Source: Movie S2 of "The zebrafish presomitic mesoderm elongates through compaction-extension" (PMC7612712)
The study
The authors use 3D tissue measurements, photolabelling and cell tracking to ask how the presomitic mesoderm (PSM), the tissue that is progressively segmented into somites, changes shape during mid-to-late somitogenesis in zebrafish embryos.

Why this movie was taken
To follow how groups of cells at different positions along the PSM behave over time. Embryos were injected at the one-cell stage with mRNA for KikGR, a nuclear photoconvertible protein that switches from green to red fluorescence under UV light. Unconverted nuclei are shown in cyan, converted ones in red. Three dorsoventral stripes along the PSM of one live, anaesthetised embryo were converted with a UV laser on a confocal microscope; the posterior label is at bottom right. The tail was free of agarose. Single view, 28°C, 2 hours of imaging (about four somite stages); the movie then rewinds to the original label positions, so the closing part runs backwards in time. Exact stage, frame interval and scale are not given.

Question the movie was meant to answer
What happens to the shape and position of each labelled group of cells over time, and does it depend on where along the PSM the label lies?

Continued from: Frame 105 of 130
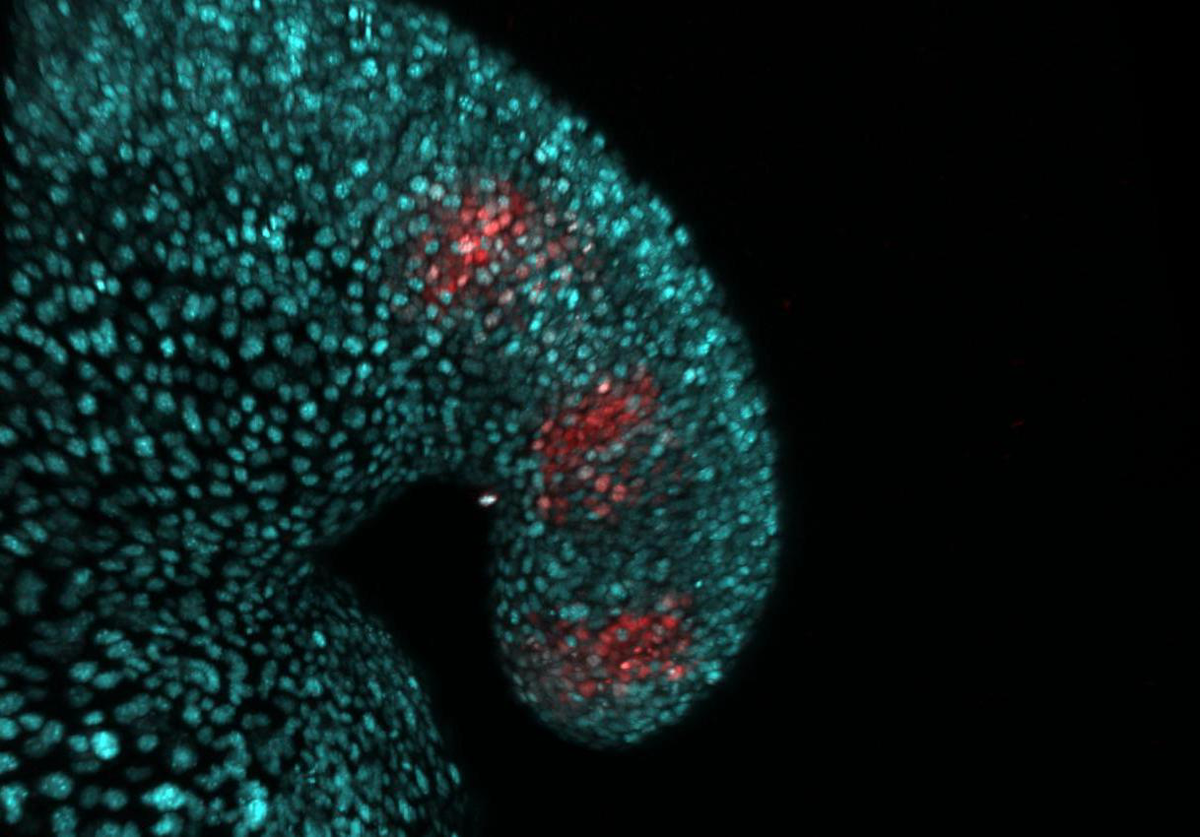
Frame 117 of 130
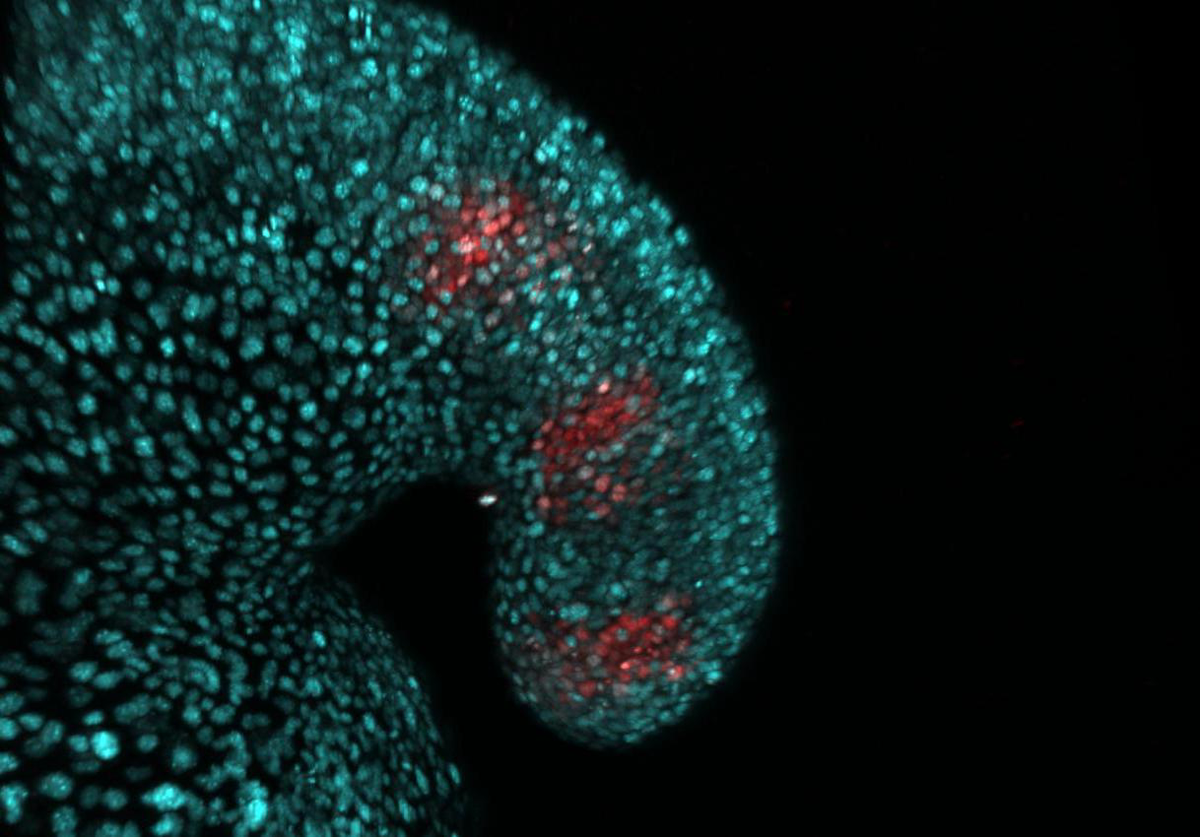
The PSM shows no visible change: all three labelled groups, the pale nuclei beside the two anterior cores and the tailbud keep the same nuclear arrangement. This is the second time point held during the rewind, so the stillness says nothing about how fast the tail elongates or how freely its cells move.

Compared at this one age, the anterior group looks about as interleaved with unconverted nuclei as the posterior group, whose converted nuclei still form a fairly dense dorsal cluster with a fainter ventral part. Interleaving alone therefore does not separate the two positions. Many of the nuclei interrupting the anterior core are bright and rounded like surface nuclei, so overlying skin probably accounts for much of its mixed look, and uneven conversion may explain the faint part of the posterior group. The axial lengthening of the dense posterior cluster remains the firmer evidence that PSM deformation depends on position.

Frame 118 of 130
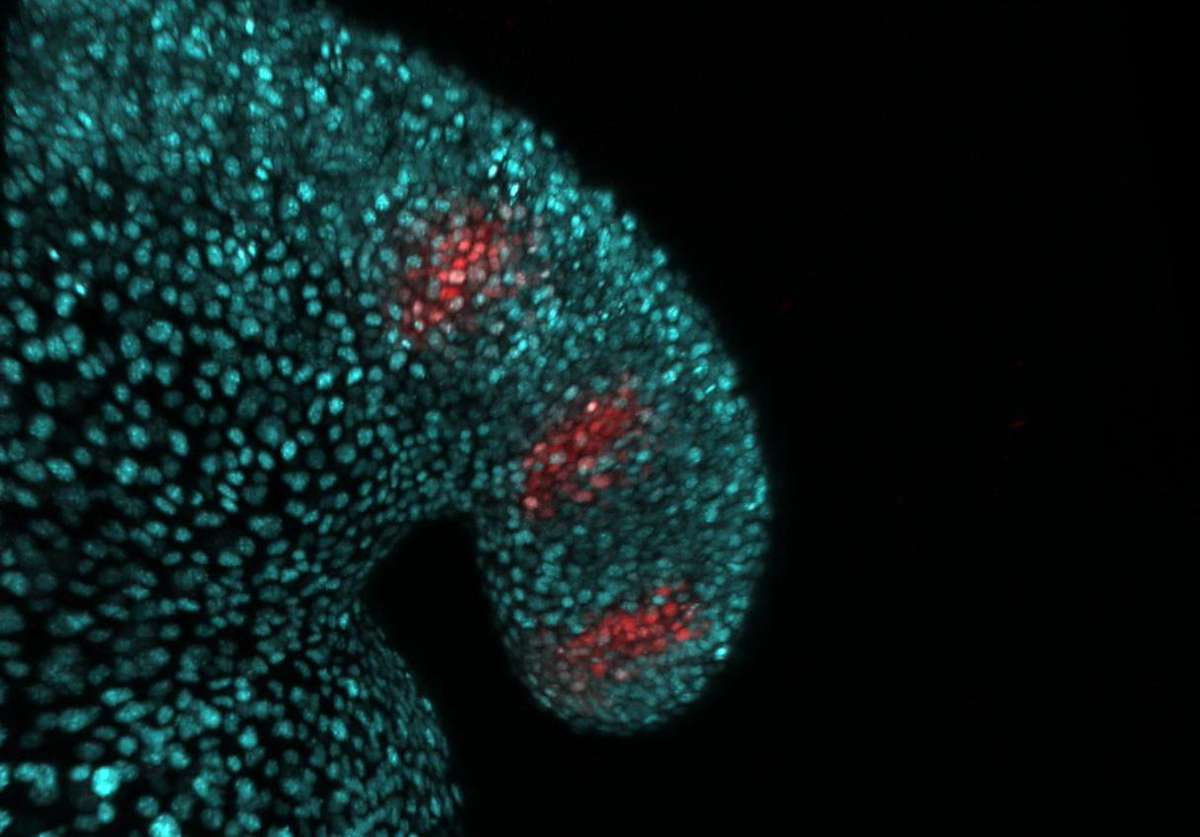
The rewind has reached what resembles the first time point, the original labels, so the shorter, more curled tail is the starting anatomy and not retraction. Read forward, the PSM already deforms more posteriorly in the first interval: the middle-to-posterior spacing grows by about 15%, the anterior-to-middle spacing by only a few per cent, though unbending may contribute.

The posterior group begins here as a slender oblique stripe, more than twice as long dorsoventrally as along the axis, and then thickens along the axis by nearly half. Axial stretching, with or without neighbour exchange, would explain this, although superficial cells beginning to slide off its tipward edge could supply part of it. Its ventral part is faint even here, which supports uneven conversion as the cause.

The pale nuclei now lie over or close beside the two anterior cores. That is as expected if one UV stripe marked several depths, with a superficial layer, probably skin, later sliding tipward relative to the PSM. The middle core keeps its stripe shape and the bright nucleus at its anterior edge.

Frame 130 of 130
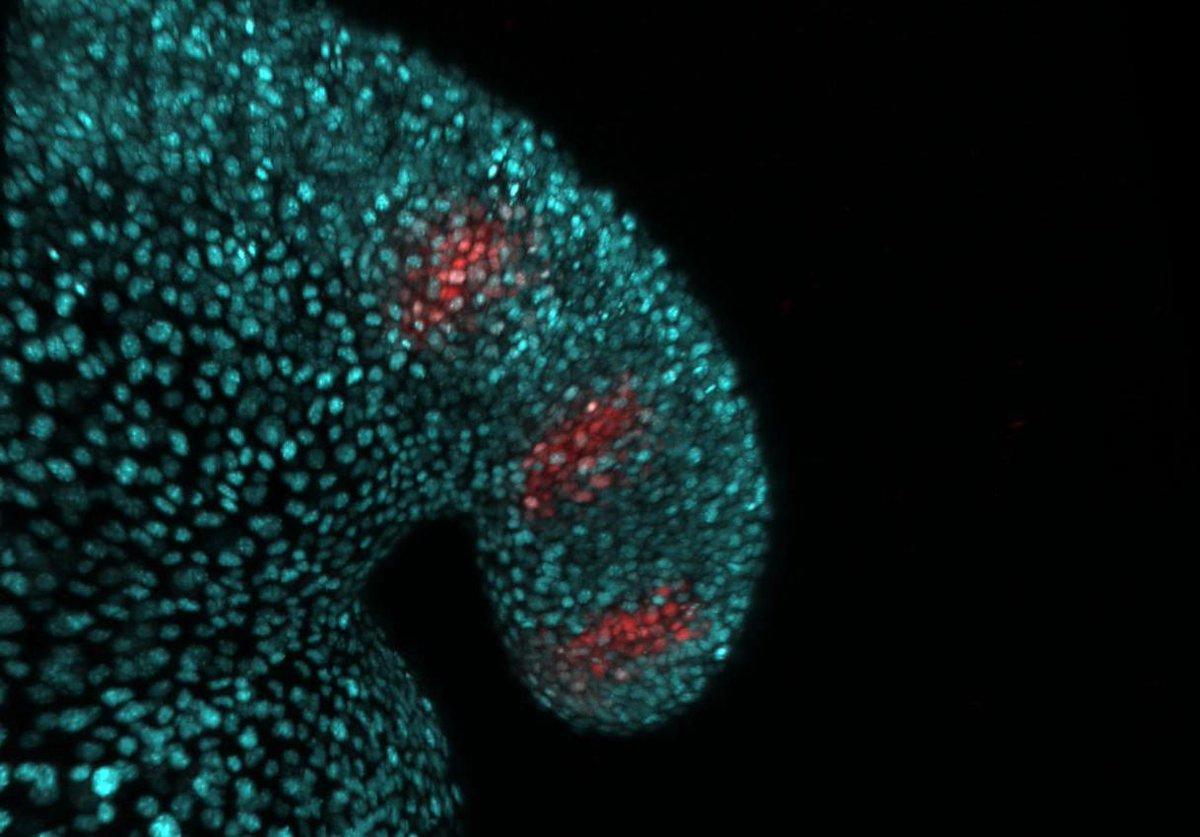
The PSM shows no visible change: all three labelled groups keep the same nuclear arrangement, so this is the first time point held to the end of the rewind. Ten equal holds fill the movie, confirming five displayed time points seen forward and then backward.

Taken together, the states show that deformation depends on axial position. The posterior group, a slender stripe here, about doubles its axial spread and becomes a patchy, nearly round cluster as the tail grows. The middle core thickens by about half but stays coherent, and the anterior core keeps nearly the same proportions. Stretching, probably with neighbour exchange, would explain the posterior change. Its dorsoventral spread shrinks little if at all, so extension is clear in this view but convergence is not.

The anterior group looks broad here partly because pale, rounded nuclei flank its core; their departure, probably as skin sliding off, would leave a narrower-looking stripe without any PSM compaction. Compaction remains plausible from other work on maturing PSM, but testing it needs depth and left-right width, which this single view does not give.

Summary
The zebrafish PSM elongates with the tail while its cells mature from freely rearranging tissue near the tailbud to firmer tissue anteriorly; that gradient is known from other work (PMC5576075). Converted KikGR nuclei tag three groups of cells. The movie shows five time points, probably about 30 minutes apart if evenly spaced over two hours.

At the start (frames 1–13) all three groups are compact oblique stripes. By about 30 minutes (14–26) the tail has begun uncurling, the posterior stripe has thickened and the middle-to-posterior spacing has grown by about 15%. At about 60 and 90 minutes (27–52) the cleft cuts deeper toward the trunk; most of the further separation of these groups comes in the second of these steps, when the middle core also thickens. By about 120 minutes (53–78) the middle-to-posterior spacing has grown by roughly 40%, the anterior-to-middle spacing by about 15%. The dense posterior group has lengthened along the axis and become patchy; the two anterior cores remain coherent. Partly converted nuclei, probably skin, have shifted tipward relative to those cores, and a row near the tip has done the same at the posterior group. The rest is the rewind and adds no new behaviour.

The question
The movie answers this for shape and position in side view: deformation is graded along the PSM and strongest posteriorly. Between frames 1 and 70 the posterior group, leaving out the row near the tip, about doubles its axial spread. It goes from a stripe more than twice as long dorsoventrally as axially to a nearly round patch. The middle core thickens by about half and the anterior core keeps nearly the same proportions. The posterior group also moves away from the middle one faster than the anterior pair separate. Frames 104 and 130 replay earlier states.

This is the direction expected of convergent extension, which is thought to contribute to zebrafish tailbud elongation (PMC2231375). The extension is clear. Convergence is weak in this view: dorsoventral spread is unchanged overall, and about a tenth smaller for the most strongly converted nuclei. Narrowing could instead be left-right, which a projection hides. Neighbour exchange probably contributes, but PSM cells cannot be tracked across such steps, and anterior compaction and tissue volume remain untested.

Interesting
Partly converted nuclei move tipward of both anterior cores, together and by similar amounts (frames 39 and 70). In the patch behind the middle core, a small cluster keeps its arrangement from one time point to the next, like a coherent sheet. Skin and PSM may slide past each other as the tail extends. I am fairly confident of the sliding, less so that the layer is skin. Optical sections with a skin membrane marker would identify it.

A row of posterior-group nuclei stays at nearly the same distance from the advancing tip from frame 39 to frame 70, in the same order and spacing, while the dense cluster falls behind. This is probably the same sliding layer, so the full length of the posterior group overstates PSM stretching. Tailbud cells that keep pace with the tip would also fit. My confidence is moderate. Depth-resolved tracking at intervals of a few minutes, with skin and tailbud progenitor markers, would separate these.

Small, very bright nuclei or fragments appear in the tail at frames 39 and 70, including a thin bar resembling a metaphase plate. They could be dividing or dying cells, perhaps stressed by UV. My confidence is low. Phospho-histone H3 and cleaved caspase-3 staining, compared with unconverted siblings, would separate these.

